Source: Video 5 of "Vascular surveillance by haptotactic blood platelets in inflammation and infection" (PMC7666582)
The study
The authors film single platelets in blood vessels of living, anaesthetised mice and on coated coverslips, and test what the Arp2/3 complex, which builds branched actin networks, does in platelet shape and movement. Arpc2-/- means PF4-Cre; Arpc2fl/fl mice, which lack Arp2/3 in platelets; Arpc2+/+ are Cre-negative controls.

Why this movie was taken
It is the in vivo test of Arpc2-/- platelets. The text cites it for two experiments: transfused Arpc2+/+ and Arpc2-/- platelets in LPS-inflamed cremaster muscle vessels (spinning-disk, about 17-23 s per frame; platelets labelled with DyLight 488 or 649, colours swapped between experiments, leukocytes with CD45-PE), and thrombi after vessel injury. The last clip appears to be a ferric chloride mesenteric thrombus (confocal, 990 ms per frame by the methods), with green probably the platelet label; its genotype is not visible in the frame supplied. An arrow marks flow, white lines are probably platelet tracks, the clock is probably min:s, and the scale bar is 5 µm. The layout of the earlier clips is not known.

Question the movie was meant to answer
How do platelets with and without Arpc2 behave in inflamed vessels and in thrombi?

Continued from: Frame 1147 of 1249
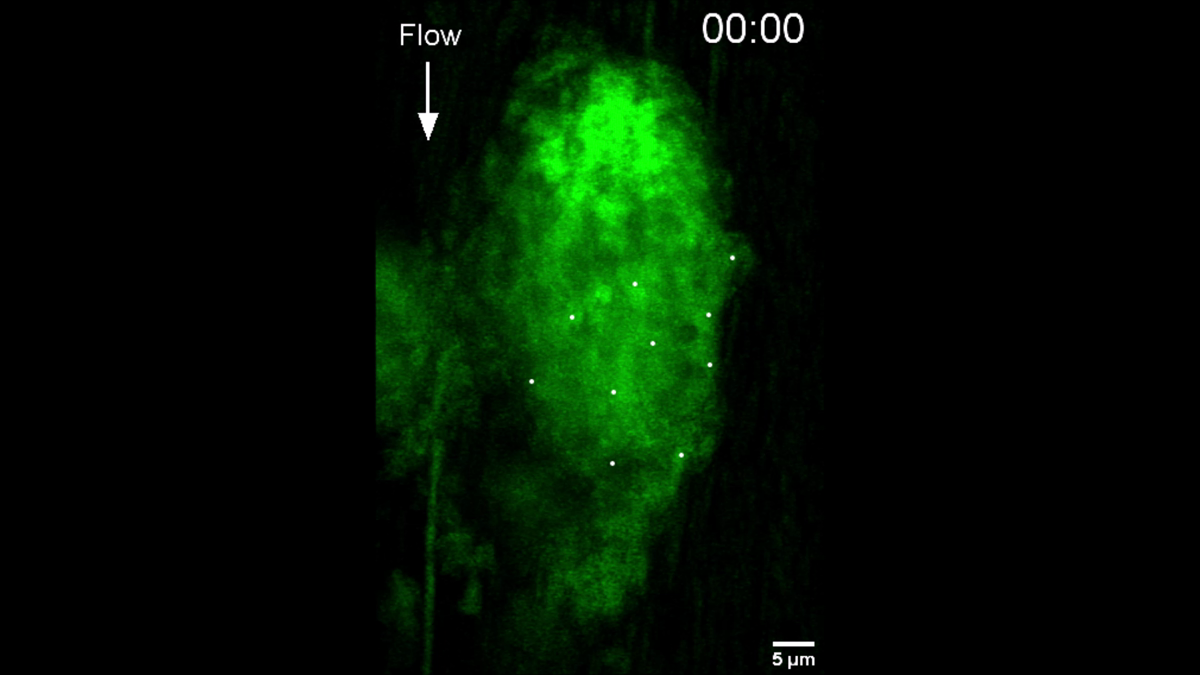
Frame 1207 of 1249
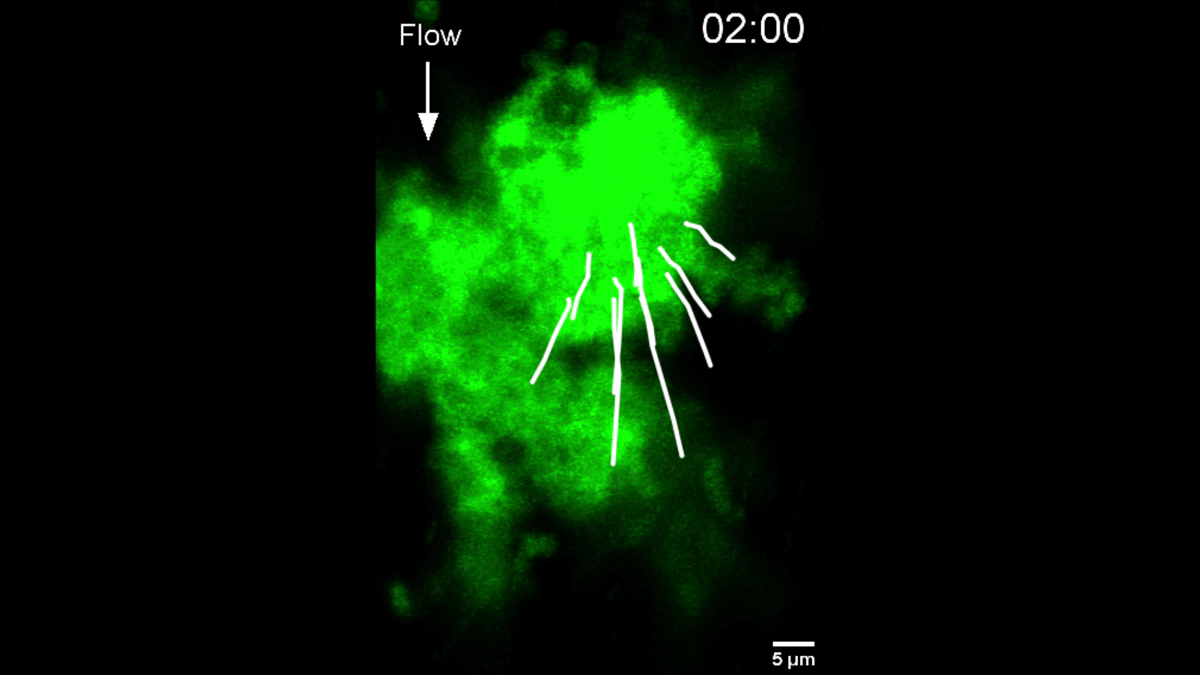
The Arp2/3-deficient thrombus contracts in a staggered way, visible in this replay of its first two minutes (no new evidence). Points about halfway back move roughly 6 µm toward the head in each of the first two half-minutes, then almost stop. The two farthest cover 4-5 µm, then 7-9 µm, and are still advancing about 3 µm in the last half-minute. One pair along the midline even separates slightly, from about 8 to 10 µm, before closing to 2-3 µm. Platelets nearer the head therefore probably tighten first, stretching the links behind them before the rear catches up, as expected when myosin tension passes through integrin-fibrinogen bonds.

Fine lines beside the thrombus vanish by 1:00, so a focus shift may contribute to the CD42 rise I linked to packing; the converging tracks are stronger evidence.

The far-flank lobe extends to roughly 10 µm only between 1:30 and 2:00, while the core tightens, suggesting loosely attached new platelets.

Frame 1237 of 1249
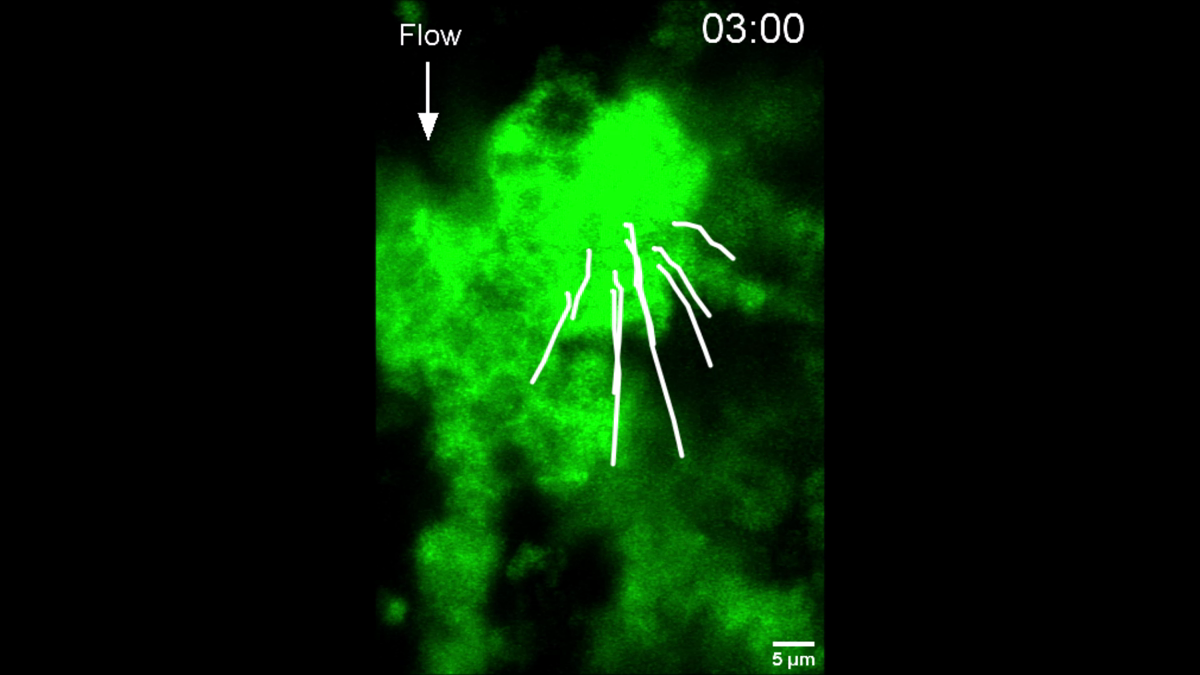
The Arp2/3-deficient thrombus is settling into a tightened state, and this last minute is a replay, so it adds detail but no independent evidence. Most marked points gain only about 0.5-1.5 µm, though one near the midline still moves about 2.5 µm upstream. The far flank of the head draws in by a similar 1-1.5 µm, so residual contraction now narrows the mass as well as shortening it. Myosin tension is probably nearly balanced by packed platelets and their integrin-fibrinogen bonds.

The far-flank lobe also seems to retract: between 2:30 and 3:00 what appears to be its rounded tip moves about 3-4 µm inward and slightly upstream, where drag would carry it downstream.

Dim CD42 signal appears in the same half-minute beside the head as well as downstream. That breadth favours a focus shift or passing platelets over local recruitment. The tracks support retraction without Arpc2, but no control thrombus has been shown to judge its strength.

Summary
Platelets hold onto inflamed or injured vessels through surface receptors, probably GPIb and GPIIb/IIIa; actin and myosin then move or tighten what is held. In the LPS-inflamed cremaster vessel (clock 0-26 min), most platelets of both genotypes passed or let go, while a few held for minutes, some beside leukocytes. The two close-ups enlarge regions of this same vessel at overlapping times: region 2 from 0 to 11 min and region 1 from about 7:40 to 18 min. The marked Arpc2-/- platelet stayed compact for over 11 min, ending about 1 µm from its start. The marked Arpc2+/+ platelet held for about 5 min, then moved to end about 8 µm away, some 5 µm of it beyond shared tissue motion and most of that within about 1.5 min. These distances use the close-up scale bars; the overview bar would make them about 1.5 times larger. In the mesenteric vessel, an Arpc2-/- thrombus shortened from about 50 to 32 µm in 2 min, its tracked points moving 7-20 µm upstream, then nearly stopped by 3:00. Myosin pulling through integrin-fibrinogen bonds is the likely engine, as in clot retraction (PMC1884692), although neither was imaged. Both close-ups and the thrombus were replayed.

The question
Partly. Arpc2-/- platelets adhere and build a thrombus that contracts against flow (frames 1093-1147); converging tracks rule out simple drag. In Supplementary Movie 1, a thrombus with no mutant label, presumably normal, pulls in with a similar time course: about two-thirds of its three-minute track length was drawn by 50 s, against 60 s here. Speed without Arpc2 is therefore not obviously abnormal, but this is one thrombus each, and force was not measured. The migration difference is suggestive: in one vessel the mutant stayed (frames 472-556) while the control moved (frames 733-811), opposite to the slow leukocytes, which makes passive slipping less likely. It is still one marked platelet per genotype, other control platelets also stayed put, flow direction is inferred, no lamellipodium is resolved, and a passing control platelet overlapped the marked one during its advance.

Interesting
1. Contraction was staggered: points midway back nearly stopped by about 1 min, while the farthest kept advancing and one pair briefly separated. Tension may build near the head and pass rearward. Moderately sure, from one thrombus; focus could contribute. Test by strain mapping in volumes, with myosin IIa or integrin inhibited, alongside control thrombi.

2. Platelet label of both genotypes recurred at leukocyte edges, including the advancing end of one crawling cell. Leukocytes may be docking sites independent of platelet Arp2/3, or may meet platelets already on the wall. Low to moderate confidence, because overlap is not contact. Test with faster three-dimensional imaging, uropod markers and PSGL-1 or P-selectin blockade.

3. Before its close-up, the control platelet in region 1 was shifted down the vessel as a bright leukocyte passed, at about 7:20 on the overview clock; its later advance brought it back to nearly the same site. Migration may let a displaced platelet regain its place, perhaps along bound ligand, or two platelets may have used the same sites. Low confidence. Test by marking single platelets, imaging wall fibrinogen and measuring flow.

